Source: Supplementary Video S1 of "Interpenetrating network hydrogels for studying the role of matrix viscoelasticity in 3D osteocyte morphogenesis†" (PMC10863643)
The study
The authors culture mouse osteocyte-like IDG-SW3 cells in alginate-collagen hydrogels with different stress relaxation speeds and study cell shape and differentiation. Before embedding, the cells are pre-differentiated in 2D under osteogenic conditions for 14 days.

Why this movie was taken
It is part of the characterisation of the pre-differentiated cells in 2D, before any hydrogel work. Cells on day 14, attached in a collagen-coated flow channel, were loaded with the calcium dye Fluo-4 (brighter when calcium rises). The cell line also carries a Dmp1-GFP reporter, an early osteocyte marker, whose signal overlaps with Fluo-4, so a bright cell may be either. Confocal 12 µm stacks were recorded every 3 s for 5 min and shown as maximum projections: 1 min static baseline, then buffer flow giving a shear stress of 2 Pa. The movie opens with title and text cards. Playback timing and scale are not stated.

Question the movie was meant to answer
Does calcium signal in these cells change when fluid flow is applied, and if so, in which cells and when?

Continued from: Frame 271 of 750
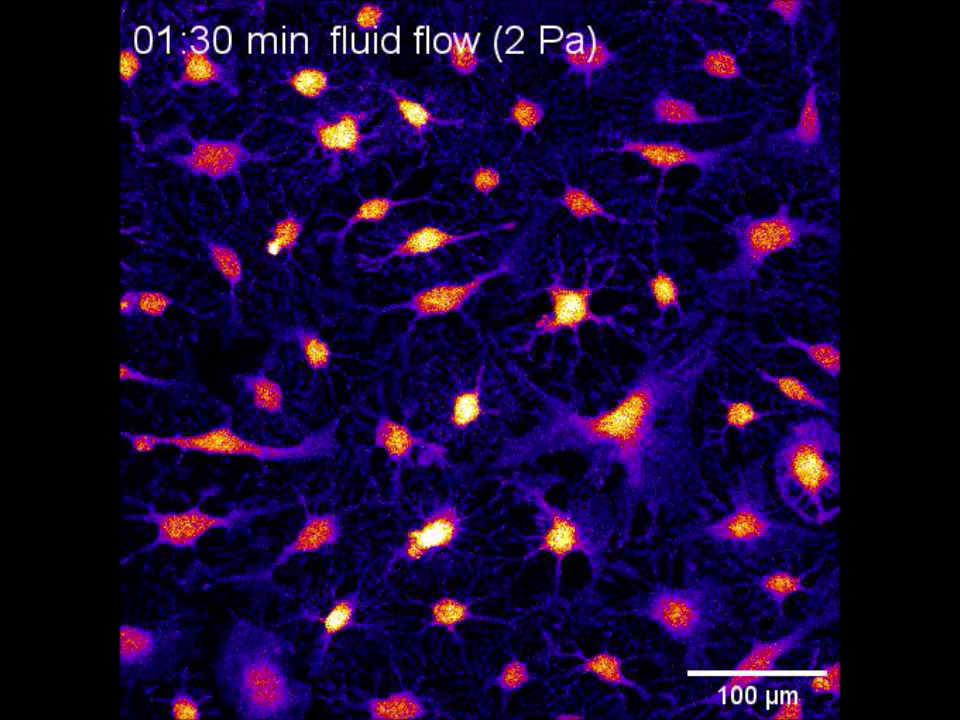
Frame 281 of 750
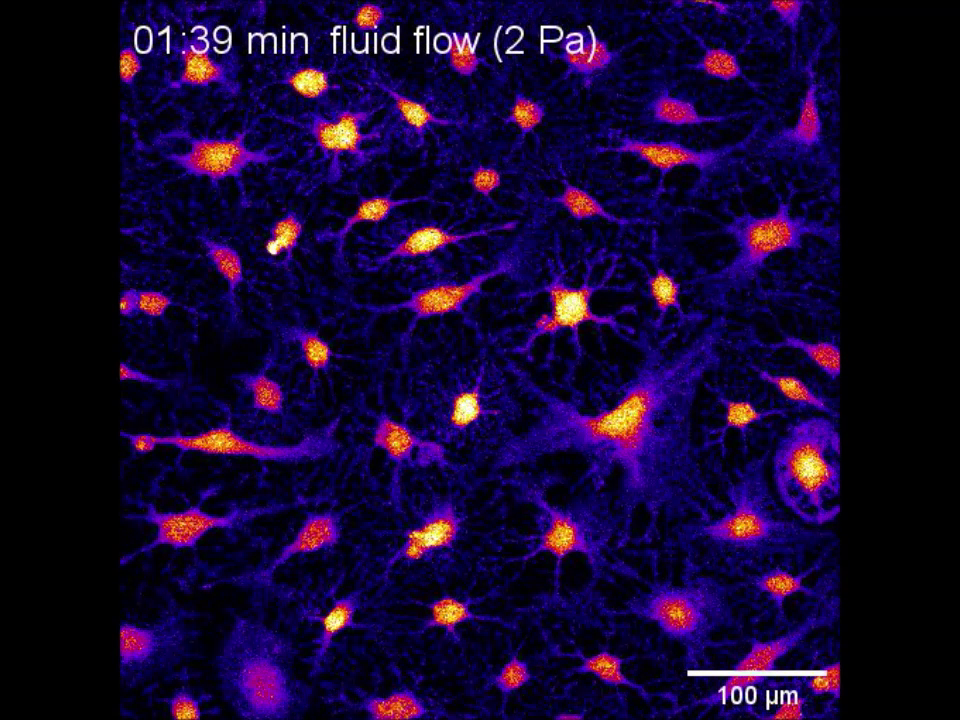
The three cells in the lower half that rose together are clearing calcium while two neighbours elsewhere begin to rise, so the layer still produces local transients about 40 s into flow. The branched cell dims gradually, and the lobed cell more slowly, leaving saturation through most of its body by 01:39. Its attached lobes dim along with the body, so they probably share its calcium, unlike the lobe of the displaced-lobe cell. The spindle-shaped cell falls only partway by 01:36 and has turned up again by 01:39, so its stores can evidently release repeatedly within about fifteen seconds.

A broad cell with short processes in the upper left, resting through 01:36, brightens across its body at 01:39. In the same time step the displaced-lobe cell, about 75 µm away and back at rest by 01:33, starts to rise again. Simultaneous onset in two separated cells fits a shared cue such as released ATP, or coincidence, and three-second sampling cannot show which led. Another cell equally near stays unchanged, so any such signal did not reach all neighbours. Both lie more than 200 µm from the recovering trio, so a signal from there is unlikely. A long sensing delay or spontaneous firing could also explain them. The many-branched dendritic cell barely changes in this interval.

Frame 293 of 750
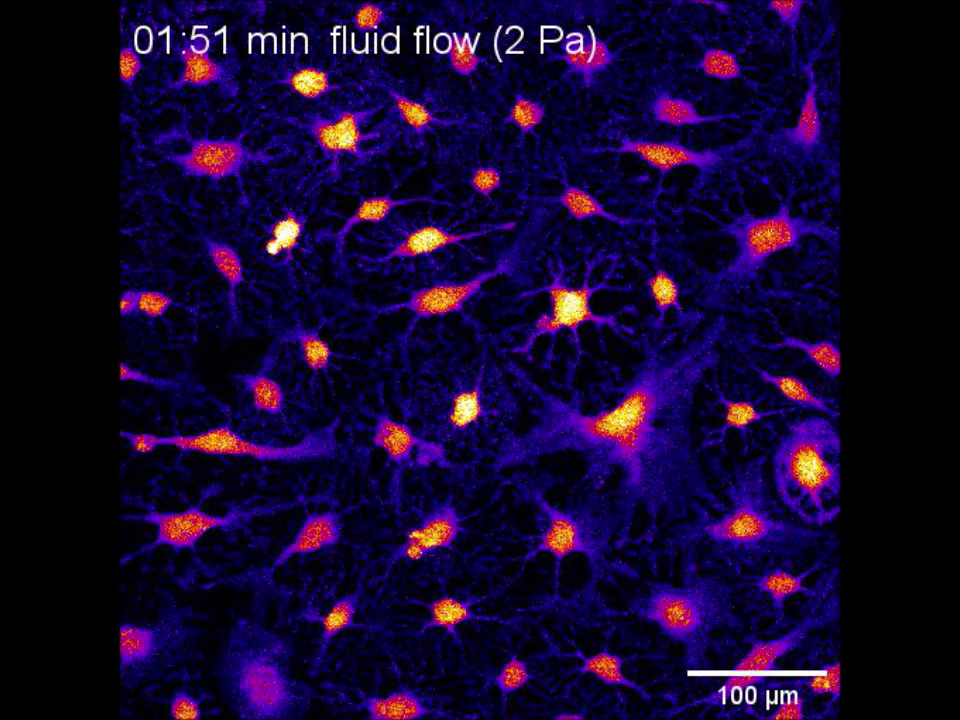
Calcium signalling is recurrent in single cells: the displaced-lobe cell, which had cleared its body calcium, completes a second rise nearly a minute into unbroken flow. Its body is bright at 01:42, pauses, and saturates by 01:48, still bright at 01:51. The lobed and lower-half spindle cells have also risen more than once, so enough releasable calcium and channel activity returns within tens of seconds, probably through store refilling and renewed IP3 receptor opening. Its lobe stayed bright while the body was low, as it had before flow, so the lobe's signal does not set the body's and the two may be weakly coupled.

The broad upper-left cell peaks near 01:42 and is dim by 01:48, a transient lasting only about ten seconds. Having started together with the displaced-lobe cell, it ends while that cell is still climbing, so even if a shared cue such as ATP set them off, each cell shaped its own time course.

In the lower half, the lobed cell keeps clearing calcium, and the spindle-shaped cell passes a further, smaller peak at 01:42 before falling close to rest by 01:51.

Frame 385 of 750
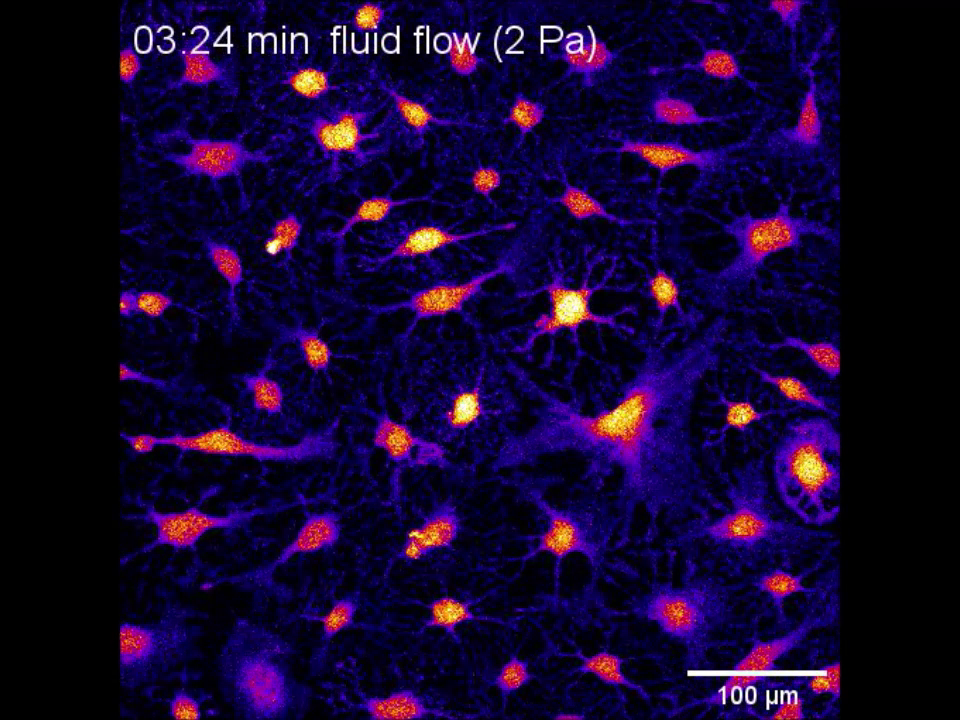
The layer is settling while flow continues, but only after more repeat firing. The spindle-shaped cell near the upper edge, back at rest by 01:51, jumps to saturation within one time step at 01:57, its strongest rise yet, and clears by about 02:12. The lobed cell fires for a third time from 02:06, peaks at 02:09, and is near rest by about 02:27. The displaced-lobe cell's body has cleared by 02:03 and shows only a small bump at 02:09. After that activity is sparse and weak: the small rounded cell flickers up at 02:21, and a small branched cell toward the right edge rises slowly and modestly around 02:30–03:00. By 03:24 a rounded cell at the upper edge, an early responder, is brightening again. Most cells have probably adapted to the unbroken stimulus: mechanosensitive channels may have desensitised, stores may be partly depleted, or flow may be washing away released ATP.

The displaced lobe stays saturated beside its low body, consistent with a poorly connected or leaky compartment, though trapped dye or GFP could contribute.

The compact central cell levels off slightly above its static signal and carries a small bulge, possibly a bleb, on one side. The many-branched dendritic cell has crept upward since flow began, modestly but beyond its static fluctuation, which Dmp1-GFP alone would not explain over minutes.

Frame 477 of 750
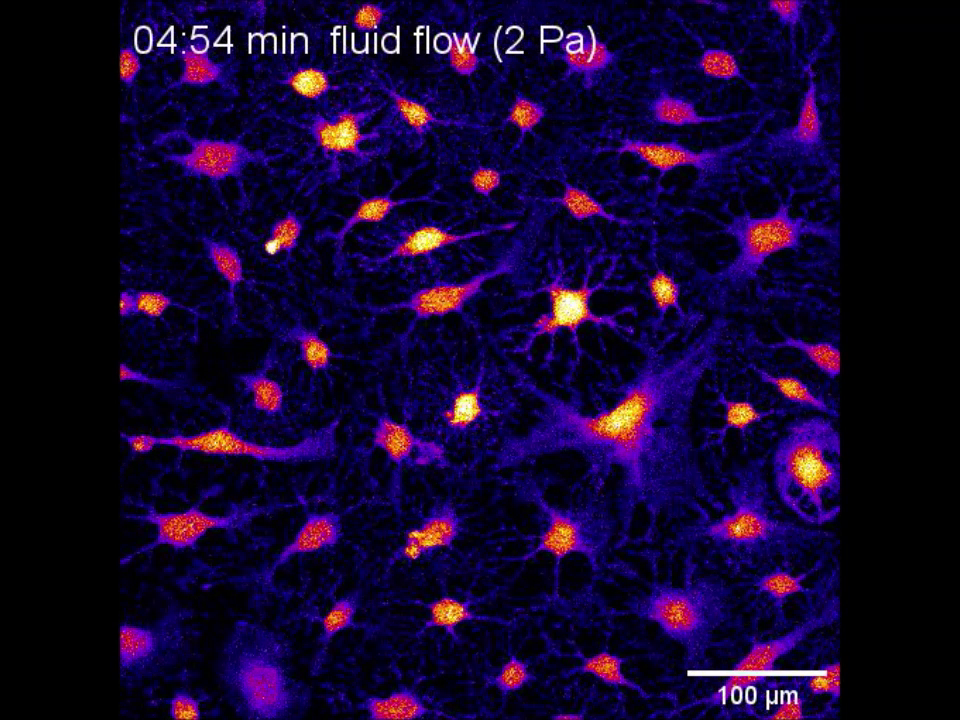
Calcium signalling has become rare but has not stopped: isolated cells still fire under unbroken flow two to three minutes after it began. A small branched cell in the lower half, steady until now, brightens abruptly at 03:30 and returns to rest by about 03:48. A rounded cell at the upper edge, an early responder, rises repeatedly, with peaks near 03:24, 03:42, 04:00 and 04:15, the last the strongest, and is quiet again by about 04:30. Most other former responders hold their resting signal. The response is therefore concentrated soon after the onset of flow, with sporadic firing afterwards. Desensitised channels or receptors, or washout of ATP, could explain the quiet majority, while the repeating cell must keep refillable stores and working release. A first rise this late could also be spontaneous, since the static minute is too short to exclude rare transients.

The many-branched dendritic cell continues its slow climb, reaches its highest signal near 04:06 and then eases slightly. This is too gradual for the spikes seen elsewhere but reversible, so it probably includes raised calcium on top of any Dmp1-GFP, although a small change in focus could contribute.

The displaced lobe remains saturated beside its low body. The compact central cell keeps its bulge without clear brightening of its body.

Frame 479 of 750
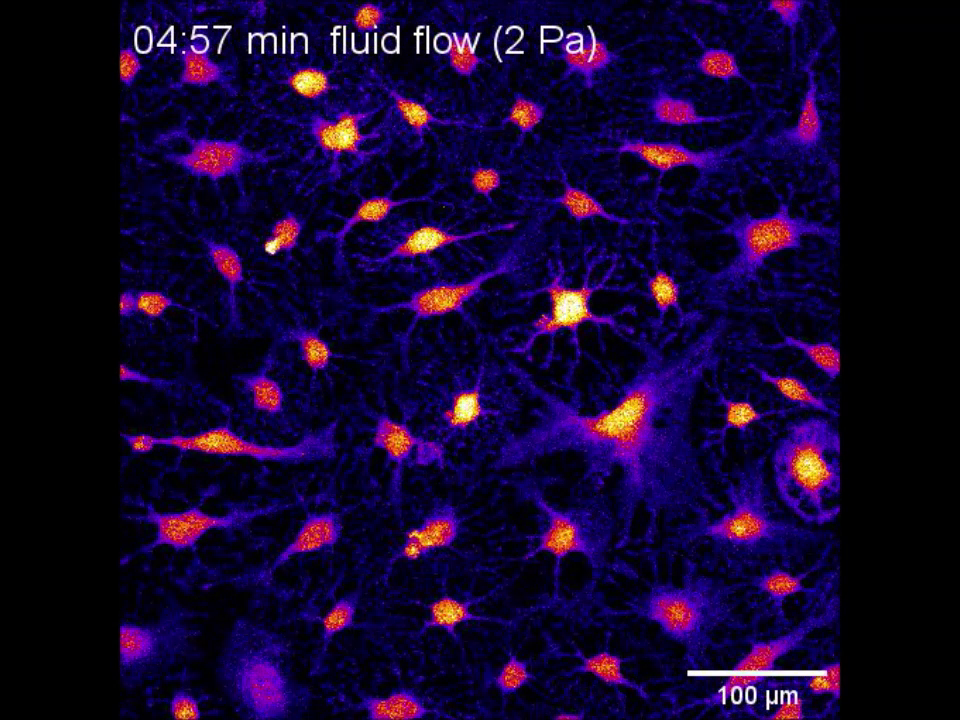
The layer is quiet almost four minutes into flow: between these two consecutive time points, only three seconds apart, no cell raises or clears calcium beyond the small flicker seen across the field. A rapid rise like those just after flow began would have shown here, although three seconds is too short to say much when late firing is sporadic.

The bodies and processes hold their positions, so the cells stay attached under the same drag that accompanied their early transients. Steady force no longer drives many cells at once, probably because channels or receptors have desensitised, but the isolated rises of the preceding minutes show that the layer has not lost the ability to fire. The displaced lobe, the compact central cell and the many-branched dendritic cell hold their brightness across this step, so calcium and Dmp1-GFP still cannot be fully separated there.

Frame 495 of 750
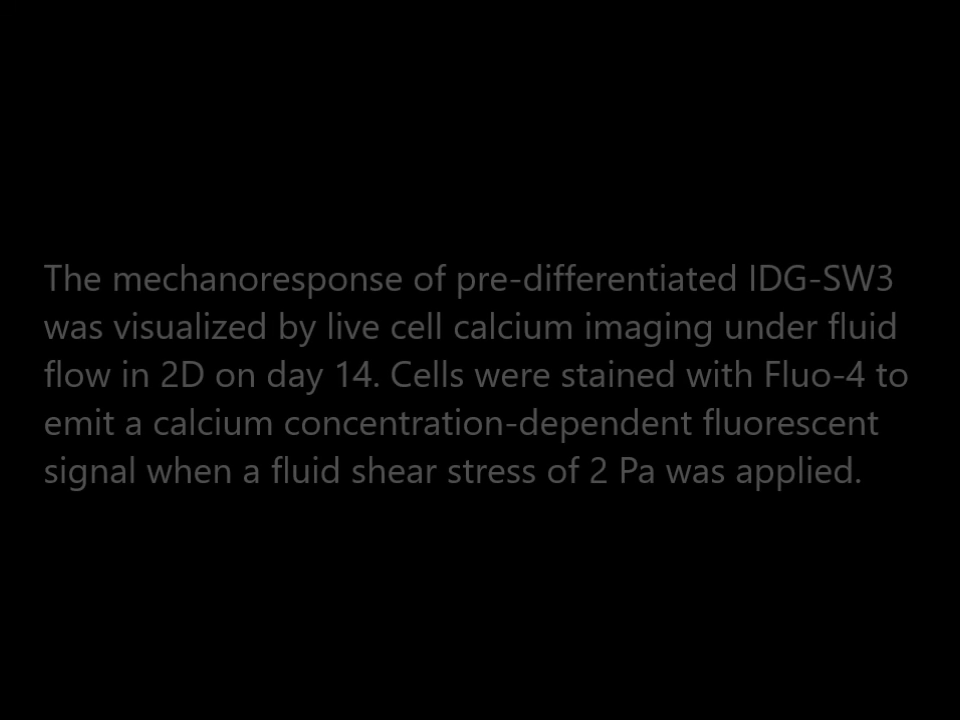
The cells have left the screen and the recording ends with flow still on at its last visible time point, 04:57, so the darkness is not a loss of Fluo-4 signal. Whether calcium would respond to stopping or restarting flow is not shown, and a second onset would have been the direct test of desensitisation.

The card calls the behaviour a mechanoresponse, and the movie largely supports that. After a static minute with no transients, about a third of the cells, scattered through the layer, raised calcium clearly, most of them within thirty seconds of flow starting. They cleared it within tens of seconds, and several fired again, one as late as 04:15. Both compact and branched cells took part, so shape alone did not predict who responded.

Two limits remain. Starting flow also renews the buffer, so a chemical or temperature change could have contributed. Steadily bright cells also cannot be called non-responders, because Dmp1-GFP or saturation may hide their calcium.

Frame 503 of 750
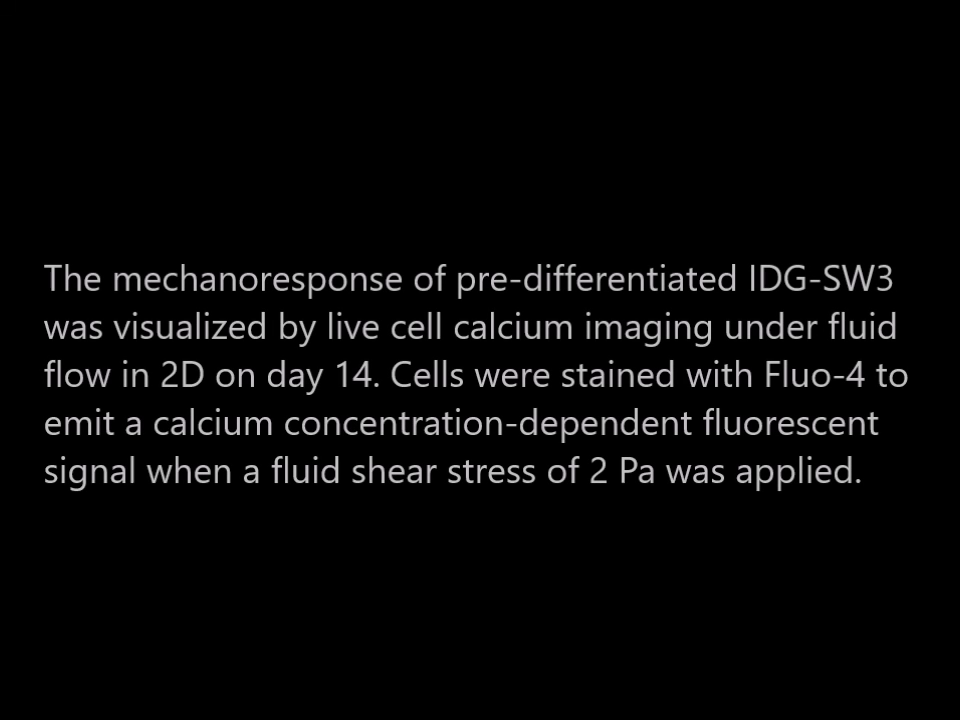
The IDG-SW3 cells remain off screen and only the closing card is brightening, so this interval adds nothing about their calcium, their Dmp1-GFP or their response to shear.

The card calls the Fluo-4 signal dependent on calcium concentration, which holds only within limits. Fluo-4 is known to bind calcium with a dissociation constant of roughly 0.3 µM, so it follows moderate rises from rest well but flattens as calcium climbs into the micromolar range. The displayed signal also clipped in the strongest responders. The movie therefore shows which cells rose and roughly when, but not which released or admitted the most calcium. The card does not mention Dmp1-GFP, which also contributes to the brightness, so the rapid rises and falls after flow began remain the sound evidence for calcium signalling.

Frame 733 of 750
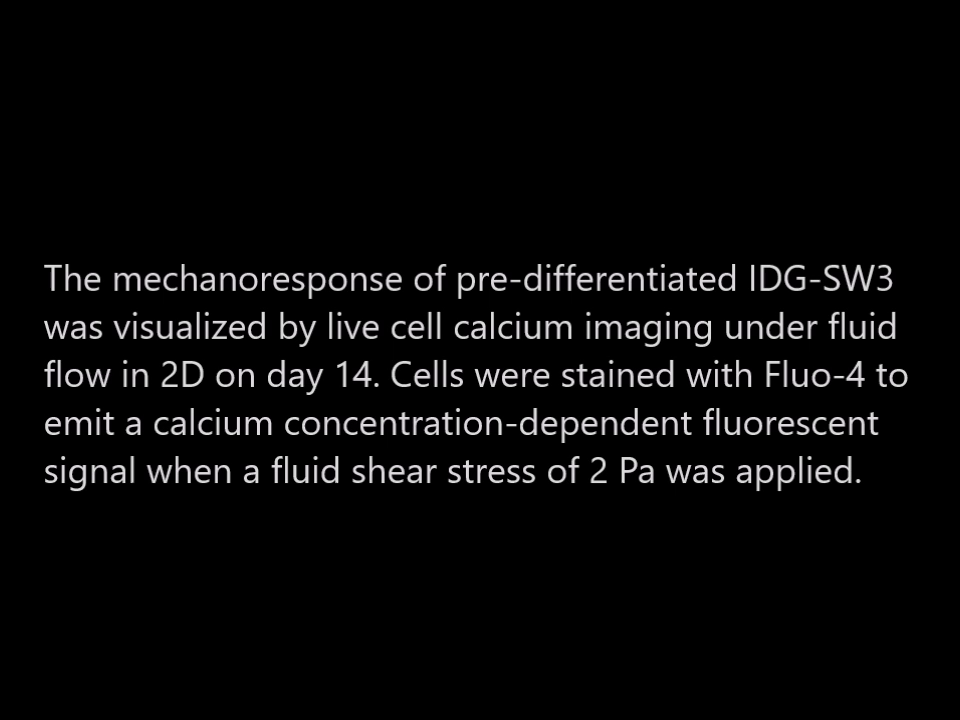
The IDG-SW3 cells do not return: the closing card stays up and is starting to fade, so nothing new is seen of their calcium, their Dmp1-GFP or their recovery after flow.

The card's 2 Pa helps to place the response already seen. Models of loaded bone predict roughly 0.8 to 3 Pa on osteocyte processes in canaliculi, so the force is physiological in size, but its delivery differs. In bone, flow oscillates with each load and drags on tethered processes in narrow channels, whereas these cells lay open on collagen, with their bodies exposed to the stream. Their early, scattered transients therefore show that some cells at this stage can raise calcium when flow starts, but not that they would sense load the same way in a 3D matrix. Repeated or oscillating flow might also sustain firing that faded here, though this movie does not test it.

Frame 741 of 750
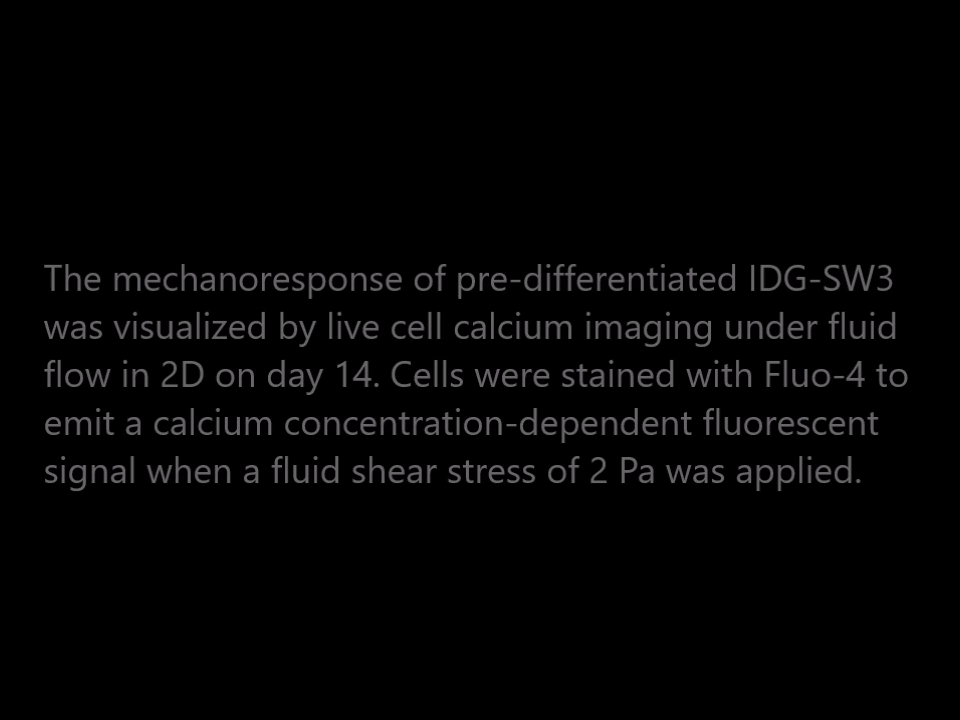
The IDG-SW3 cells are no longer on screen and the closing card is only fading, so this interval shows no further calcium signalling and leaves the reading of the response unchanged.

For the question the movie was meant to answer, calcium did change after flow began, but in a scattered minority of cells, with staggered onsets, several repeats and only isolated firing in the later minutes. How the calcium rose remains inferred. Removing external calcium or blocking Piezo1 would test entry, emptying the endoplasmic reticulum with thapsigargin, which suppresses flow-induced spikes in MLO-Y4 cells [PMC10828510], would test store release, and apyrase, which breaks down ATP, would test purinergic signalling. Dmp1-GFP imaged before dye loading would show whether the responders were further toward the osteocyte state, which this movie cannot tell.

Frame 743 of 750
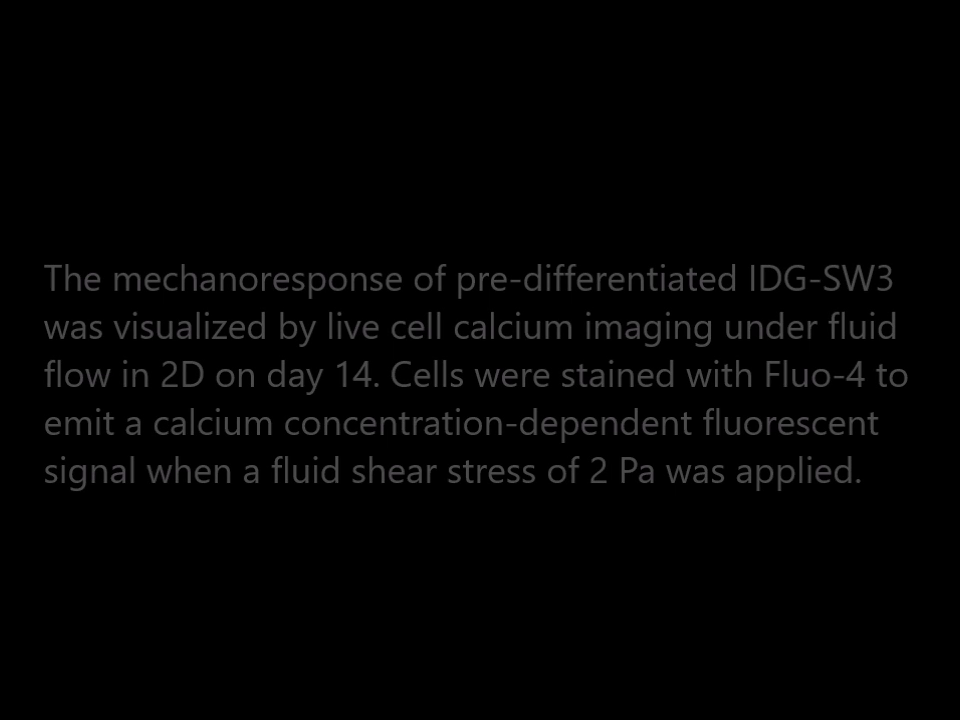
The IDG-SW3 cells stay off screen while the closing card dims further, so this interval adds no evidence about their calcium, their Dmp1-GFP or their recovery from shear. The last biological state on record remains a quiet, still-attached layer at 04:57, with flow still running, and the earlier reading stands: a scattered minority of cells fired soon after flow began, several repeated, and firing became rare and isolated rather than ending at a clear time.

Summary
IDG-SW3 cells, partway from osteoblast to osteocyte, probably convert fluid drag into calcium signals through mechanosensitive entry and store release, while pumps restore the resting level. At 00:00 they formed a mixed layer of compact, dendritic, spindle-shaped and spread cells. The static minute showed no transients. When flow began at 01:00, drag displaced small lobes by about 5 µm while cell bodies held firm. By 01:03 a few scattered cells brightened sharply, and others joined until about 01:15. Most strong rises lasted about ten to twenty-five seconds under continuing flow. Cells in the lower half rose again at 01:24–01:30, two upper-left neighbours rose together at 01:39, a spindle-shaped cell near the upper edge refired at 01:57, and the lobed cell fired a third time at 02:06–02:09. After that firing was rare but did not stop: a small branched cell rose at 03:30, and a rounded upper-edge cell rose repeatedly until 04:15. The cells stayed attached, so most probably adapted to steady shear, but depleted stores or washed-out ATP could also explain the quieter layer.

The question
Partly answered. Calcium changed after flow began, clearly in about 18 of roughly 55 cells and weakly in several more. Frames 181 and 241 give the quiet baseline, 245–257 the first rises and recoveries, 271–311 later and repeated firing, and 385–479 the mostly quiet layer with isolated late transients. Rapid, reversible changes exclude Dmp1-GFP as their cause. Responders included compact, spindle-shaped and branched cells, some of each from early on, so shape did not predict response. The timing supports mechanosensing, since no cell fired in the static minute and most responders rose within thirty seconds of flow. There is no control for buffer renewal, and one static minute cannot exclude rare spontaneous firing, which could account for the late transients. Reporter overlap and saturation may hide further responders, and maturity cannot be linked to response.

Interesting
First, at least five cells rose more than once under unbroken flow. Their stores and channels may recover quickly, as in MLO-Y4 osteocyte-like cells, which spike repeatedly under steady 2 Pa flow unless store refilling is blocked; primary osteoblasts gave only one or two spikes [PMC10828510]. I am sure of the repeats but not the mechanism. IP3 receptor inhibition or thapsigargin, compared with a long static control, would test it.

Second, the displaced lobe was already very bright before flow and stayed bright while its cell body cleared and refired. It may be a poorly coupled or leaky bleb. The uncoupling looks convincing, but trapped dye or GFP could explain the brightness. The lobes on the lobed cell, by contrast, rose and fell with their body. A ratiometric calcium indicator, a membrane label and photobleaching of the neck would help.

Third, the many-branched dendritic cell did not spike but brightened slowly from soon after flow began, peaking near 04:06. It may sustain a small calcium rise instead of spiking. The slow rise is measurable, but confidence in its cause is low, because focus or projection could contribute. A red calcium indicator, separate from Dmp1-GFP, with flow stopped and restarted, would test this.

